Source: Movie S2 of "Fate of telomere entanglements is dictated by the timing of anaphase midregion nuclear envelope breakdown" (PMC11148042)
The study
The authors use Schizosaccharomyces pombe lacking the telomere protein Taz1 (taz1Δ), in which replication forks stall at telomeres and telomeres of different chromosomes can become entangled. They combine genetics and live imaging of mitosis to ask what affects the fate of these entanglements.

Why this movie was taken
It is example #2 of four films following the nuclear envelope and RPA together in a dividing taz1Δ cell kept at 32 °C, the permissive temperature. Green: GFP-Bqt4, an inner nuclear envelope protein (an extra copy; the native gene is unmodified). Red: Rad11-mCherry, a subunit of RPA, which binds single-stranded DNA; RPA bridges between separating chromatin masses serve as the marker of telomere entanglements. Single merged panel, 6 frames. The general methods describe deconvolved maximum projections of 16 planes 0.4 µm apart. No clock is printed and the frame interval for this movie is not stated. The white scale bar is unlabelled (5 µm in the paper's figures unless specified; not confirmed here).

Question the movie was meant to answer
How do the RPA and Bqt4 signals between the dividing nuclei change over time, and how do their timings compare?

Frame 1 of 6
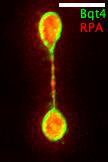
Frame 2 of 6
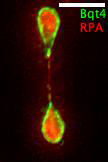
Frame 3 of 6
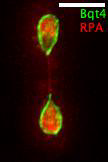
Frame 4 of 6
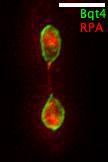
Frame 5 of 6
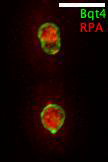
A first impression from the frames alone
RPA leaves the bridge in two steps: a large drop together with Bqt4, then a thin thread that survives without Bqt4 and disappears abruptly. Seen: RPA and Bqt4 share the bridge in frame 1. By frame 2 Bqt4 is almost gone from the midzone and RPA falls sharply to a thin thread. The thread lasts through frame 4 and is absent in frames 5 and 6, while nuclear RPA changes little at that step. Known: the fission yeast bridge opens locally at its midregion in anaphase. Inference: the first step may be loss of soluble RPA through local opening, and the second the loss of RPA-coated DNA. Opening would then precede and perhaps permit resolution, for example by admitting cytoplasm or removing membrane confinement. Order alone does not show cause.

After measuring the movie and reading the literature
Bridge RPA dims when the envelope opens
In three of four films of dividing yeast with tangled chromosome ends, the RPA protein on the bridge between the two nuclei dimmed by more than half as the surrounding membrane opened, and in all four a thin RPA-marked thread then remained without membrane marker before it suddenly disappeared.

The cause of the first step was not tested: no free nuclear reporter was filmed with RPA, and no control film with a closed or wild-type bridge is supplied. What follows separates what is seen in four cells from what is inferred.

When a fission yeast nucleus divides, its halves stay joined by a narrow membrane tube that opens at its middle. In cells without Taz1, tangled telomeres run through it, marked by RPA. In Movie S2 midzone Bqt4 falls 94% between frames 1 and 2 and RPA falls 59%. A thread with 27-41% of the starting RPA lasts through frame 4, then is near background in frames 5 and 6 (fixed rows and off-bridge controls).

The second step, a Bqt4-free thread that is lost abruptly, is seen in 4 of 4 films. The first is clear in 3 of 4: S1 (686 to 298), S2, and S3 (419 to 137). In S4 RPA falls 30%, then the thread brightens as the nuclei approach. In S3 alone RPA drops while Bqt4 is only halved; the remaining Bqt4 then goes with RPA unchanged. That step, and S4, show that green leaking into red is not the whole story, although leakage could supply a quarter to about half of the S2 drop. Stretching is too small in S1-S3.

The leading explanation is escape of mobile nuclear RPA from an opened tube, at about 50%. For it: a membrane-edged swelling with RPA in S3, gone one frame later; in S1 a nucleus loses diffuse RPA while the thread is constant; S4, with dim nuclei, has a small first step; an NLS reporter leaves the midregion in the paper. Against it: wild-type bridges show hardly any RPA at the published contrast; the S1 nuclear loss comes two intervals after the bridge drop; nuclei dim only modestly at step 1; no extra haze beside the bridge was detected (a weak test). Partial resolution, or RPA leaving the DNA, remains open.

The paper already holds the main point: RPA bridges resolve in the cytoplasm after local envelope breakdown, 65% after and 16% at it, of 74 cells. It also delays and advances opening genetically. Its Fig. 3a, apparently the S1 cell, shows the dimming without remark in what I read. What remains is modest: in 3 of 4 films bridge RPA dims at opening, so RPA scored earlier may overstate what is on DNA.

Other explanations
R1, step 1 is partial resolution: several fibres, some released at breakdown (about 25%). For: 16% of bridges resolve at breakdown; wild-type bridges are nearly free of RPA. Against: no recoiling clump seen at step 1 in S2. 
R2, RPA unbinds from DNA, or ssDNA is filled in or compacted, once in cytoplasm (about 20%). For: same wild-type point. Against: in S4 the thread brightens after opening (198 to 391), though nuclei approach at the same time. 
R3, green-to-red crosstalk or colour compression: a contributor (a quarter to about half of the S2 drop), about 5% as sole cause. Against: S4 frames 2-4, Bqt4 181 to 8 while RPA rises 198 to 282; S3 frames 2-3, Bqt4 158 to 13 with RPA 137 to 133. For: not bounded inside S2 itself. 
R4, stretching: against, separation changes 100 to 102 px (S2) and 110.5 to 109.7 (S1); S3 lengthens 9% for a 67% drop. 
R5, bleaching or focus: nuclei lose less than the bridge, but clipping weakens this test in S2. 
R6, opening causes resolution: the order here is compatible but is not a test; the paper argues it from genetics.

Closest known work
PMC11148042 (opened; the source, and the nearest): same cells, same order, same inference that opening permits resolution. Left as new: only the measured RPA drop at opening (3 of 4 films), visible in its Fig. 3a but not described in what I read. 
PMC11228871 (opened for keyword passages only; companion screen): envelope homeostasis and entanglement resolution; the keyword search returned only a reference-list passage. 
PMC6226235 (search result only): human ultrafine bridges converted to RPA-coated ssDNA; no envelope step in the abstract opening. 
PMC4735346, PMC7712896 (search results only): loss of the nuclear-cytoplasmic barrier in fission yeast meiosis. 
Searches in checks returned no report of two-stage RPA loss; they reach only titles and abstracts of open papers.

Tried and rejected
Rejected as sole causes: crosstalk, stretching, repeated frames, general dimming (weakened by clipping). Looked for escaped RPA as added haze beside the S2 bridge: 46, 39, 38, 34, 20, 18, no rise; a negative for escape but weak, as the bridge pool is tiny and frame 1 carries glow from bright nuclei; the method was not shown to detect a known escape. A universal two-step rule was rejected because of S4 (1 of 4). Nuclear loss at step 1 in S2 could not be measured reliably.

